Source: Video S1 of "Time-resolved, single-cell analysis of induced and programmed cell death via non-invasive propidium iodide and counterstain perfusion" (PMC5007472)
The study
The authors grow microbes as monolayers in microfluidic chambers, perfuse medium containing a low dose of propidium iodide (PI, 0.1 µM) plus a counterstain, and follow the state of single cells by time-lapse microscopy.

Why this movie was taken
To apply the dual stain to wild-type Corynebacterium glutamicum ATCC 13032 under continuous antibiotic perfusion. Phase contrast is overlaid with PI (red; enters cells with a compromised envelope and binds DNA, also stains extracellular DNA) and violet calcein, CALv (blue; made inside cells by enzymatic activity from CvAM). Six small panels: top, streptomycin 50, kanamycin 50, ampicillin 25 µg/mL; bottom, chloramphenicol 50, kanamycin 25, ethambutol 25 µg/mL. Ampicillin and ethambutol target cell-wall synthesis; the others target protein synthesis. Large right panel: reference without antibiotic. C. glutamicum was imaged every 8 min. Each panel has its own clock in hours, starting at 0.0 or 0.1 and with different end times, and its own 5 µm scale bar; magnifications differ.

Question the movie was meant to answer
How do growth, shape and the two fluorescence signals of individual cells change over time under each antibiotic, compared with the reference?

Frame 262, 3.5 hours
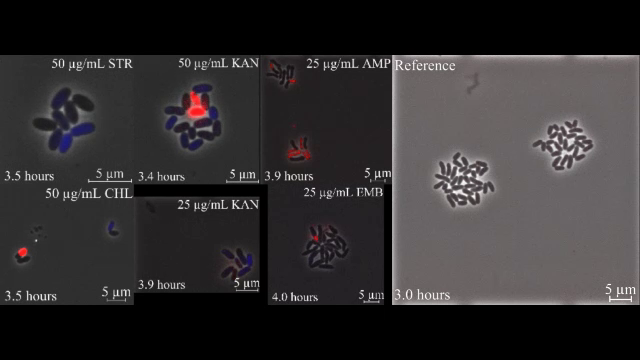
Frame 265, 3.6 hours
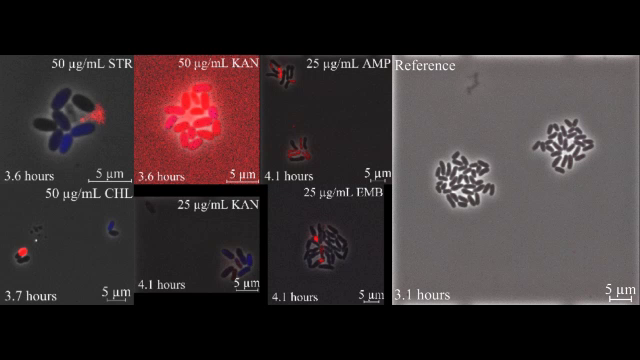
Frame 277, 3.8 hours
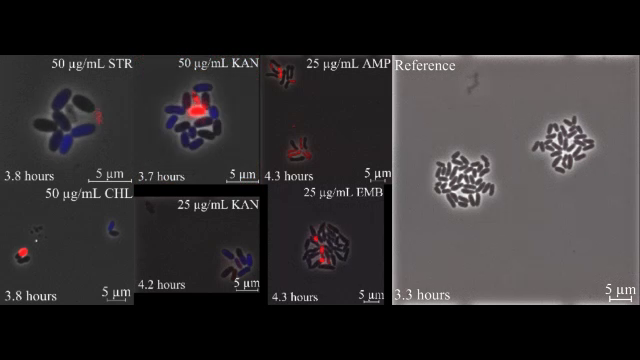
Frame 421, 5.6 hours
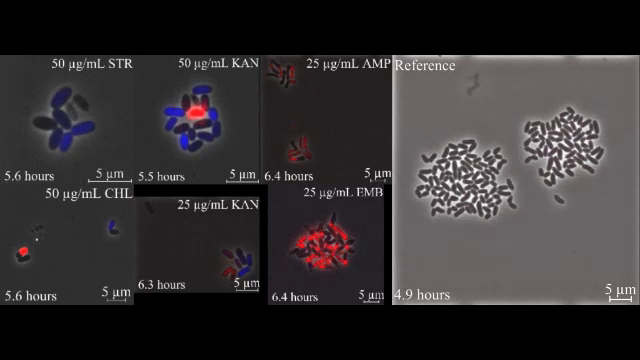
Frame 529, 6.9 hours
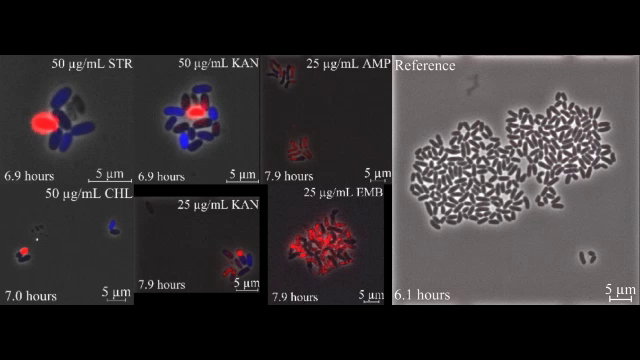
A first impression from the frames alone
Sister cells die in two ways, with early DNA-expelling deaths and late DNA-retaining deaths. Seen: the first two failures, at about 3.6 and 4.1 h, release PI-positive material and leave pale shells. The next two, at about 6.0 and 10.1 h, keep intense PI in rod outlines to 16.5 h. The first pair are neighbours that look like division sisters. Inference: early deaths may involve active wall lysis, for example by autolysins or prophage lysis enzymes still present. Later deaths may be membrane failure in cells whose lytic capacity has decayed under translation block. The time order rests on four cells, and 50 µg/mL kanamycin also has late ruptures, so a simple time switch may not be general.

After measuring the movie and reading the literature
Antibiotic-killed bacteria either burst or stay intact
In one eight-cell colony under streptomycin, two sister bacteria died early and spilled their DNA while two colony-mates died later and kept it, but the source paper already plots both outcomes, and another drug's colony does not keep that order.

What cannot be said comes first: this movie holds one streptomycin colony with four deaths and no marker of wall, phage or autolysin activity, so the proposed cause is untested.

A bacterium killed by an antibiotic can become leaky, so that propidium iodide lights the DNA inside, or its wall can tear and let the DNA out. Both happen here. Of eight cells, four fail. One becomes a pale ghost at 3.6 h with red material outside. Its neighbour fills with dye at 4.1 h, stays red for about 0.7 h, then ejects a plume and empties. Two others turn red at 5.9 and 10.1 h and stay red to the end. A red flash in the next panel coincides with the first event, but the streptomycin background stays flat and the phase image shows a new ghost, so the event is real.

Tracing divisions, the two emptied cells are sisters; the two retaining cells are not, and each has a surviving sister. So fate is discordant in 2 of the 3 pairs with a death. Two lysed cells being sisters has a 1 in 7 chance; a perfect time split, 1 in 3.

The 50 µg/mL kanamycin colony does not keep the order. Of five deaths scored, the first (1.4 h) retains its dye, the second fades, the third retains, and the two after 11 h discharge and leave pale shells. Cells can therefore still burst late under a translation inhibitor. Against my reading, pooling the two colonies leaves a weak lean the first reader's way (early 3 of 4 lose DNA, late 2 of 5; one-sided P 0.36); the last kanamycin cell was faintly red long before it discharged; and kanamycin is a different drug, so a streptomycin-specific switch is not excluded.

The reading I keep, partly inferred, is that membrane breach and chromosome loss are separate steps, the second variable in timing between cells. The cell that was red first and empty later suggests this, although its early halo may mean some DNA was already outside.

The paper already reports the two modes: Figure 3e plots these cells as 'lysed' with rapid dye loss and 'dead' with constant dye, the text explains ghosts by DNA loss and Figure 2 counts them. Aminoglycoside damage followed by delayed lysis is known in E. coli, with the same phenotypes in B. subtilis. What is left as new is one sister pair, an anecdote.

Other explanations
1. Time switch from decaying lytic enzymes: for, STR order 4 of 4 (chance 1/3) and the weak pooled lean; against, 2 of 2 KAN50 deaths after 11 h discharge and its first death (1.4 h) retains; about 10%, untested within STR. 2. Prophage CGP3 or autolysin lysis in the sister pair: for, sudden ghost in cell 1, CGP3 is spontaneously active and SOS-inducible in this strain; against, no reporter, sisters die 0.5 h apart, cell 2 is PI-filled 0.7 h before emptying; about 10%, untested. 3. Kinship sets death mode: for, 1 of 1 sister pair in which both died is concordant (chance 1/7); against, 2 of 3 pairs with a death have a survivor, so fate itself is not shared; about 10%. 4. Neighbour-triggered death: cell 1's cloud touches cell 2 and cell 3 touches cell 4, but delays are 0.5 and 4.2 h and other touching cells survive; about 5%; untested. 5. Display or exposure artefact: rejected by flat background and phase ghosts; under 2%.

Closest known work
Nearest: PMC5007472 (opened; source): same cells, same two modes; left as new is only the lineage reading (one lysed sister pair) and the remark on order. PMC8055701 (opened): kanamycin in E. coli damages membranes and condenses the cytoplasm, and ~90% of condensed cells (kanamycin and ciprofloxacin) lyse minutes to hours later, also reported for B. subtilis; same delayed-lysis principle; differs in species and has no sister analysis in the passages read. PMC10896071 (opened): levofloxacin-treated P. aeruginosa dies by explosive lysis or gradual integrity loss with PI uptake; other drug and species. PMC4834629 (opened): prophage-endolysin explosive lysis releases DNA in P. aeruginosa; model for the first reader's cause, but with genetics. PMC6173762 (opened): CGP3 activation in C. glutamicum; lead only. PMC10865782 (abstract only): lambda lysis at a pole leaves rod ghosts.

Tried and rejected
First red cloud as the KAN flash: no, STR background flat. Retaining cells as sisters: no. Low CALv predicting mode: no; STR cells 2 and 3 were both CALv-low with different modes, and CALv-bright cells both retained (STR 4) and discharged (KAN50 11.1 h). KAN25: one pole or cell fills by frame 460 and is still red at 850, none of the visible cells discharges. CHL: one pole PI+ at frame 229 stays red to the end with slow dimming; a cell in the second pair turns PI+ only near the end, too late to score; my crops clip the lower cells of both panels, so these are not counts. AMP and EMB were not scored: wall-targeting drugs, dense or tiny cells. Literature searches for sister-correlated death mode found nothing direct; titles and abstracts only.

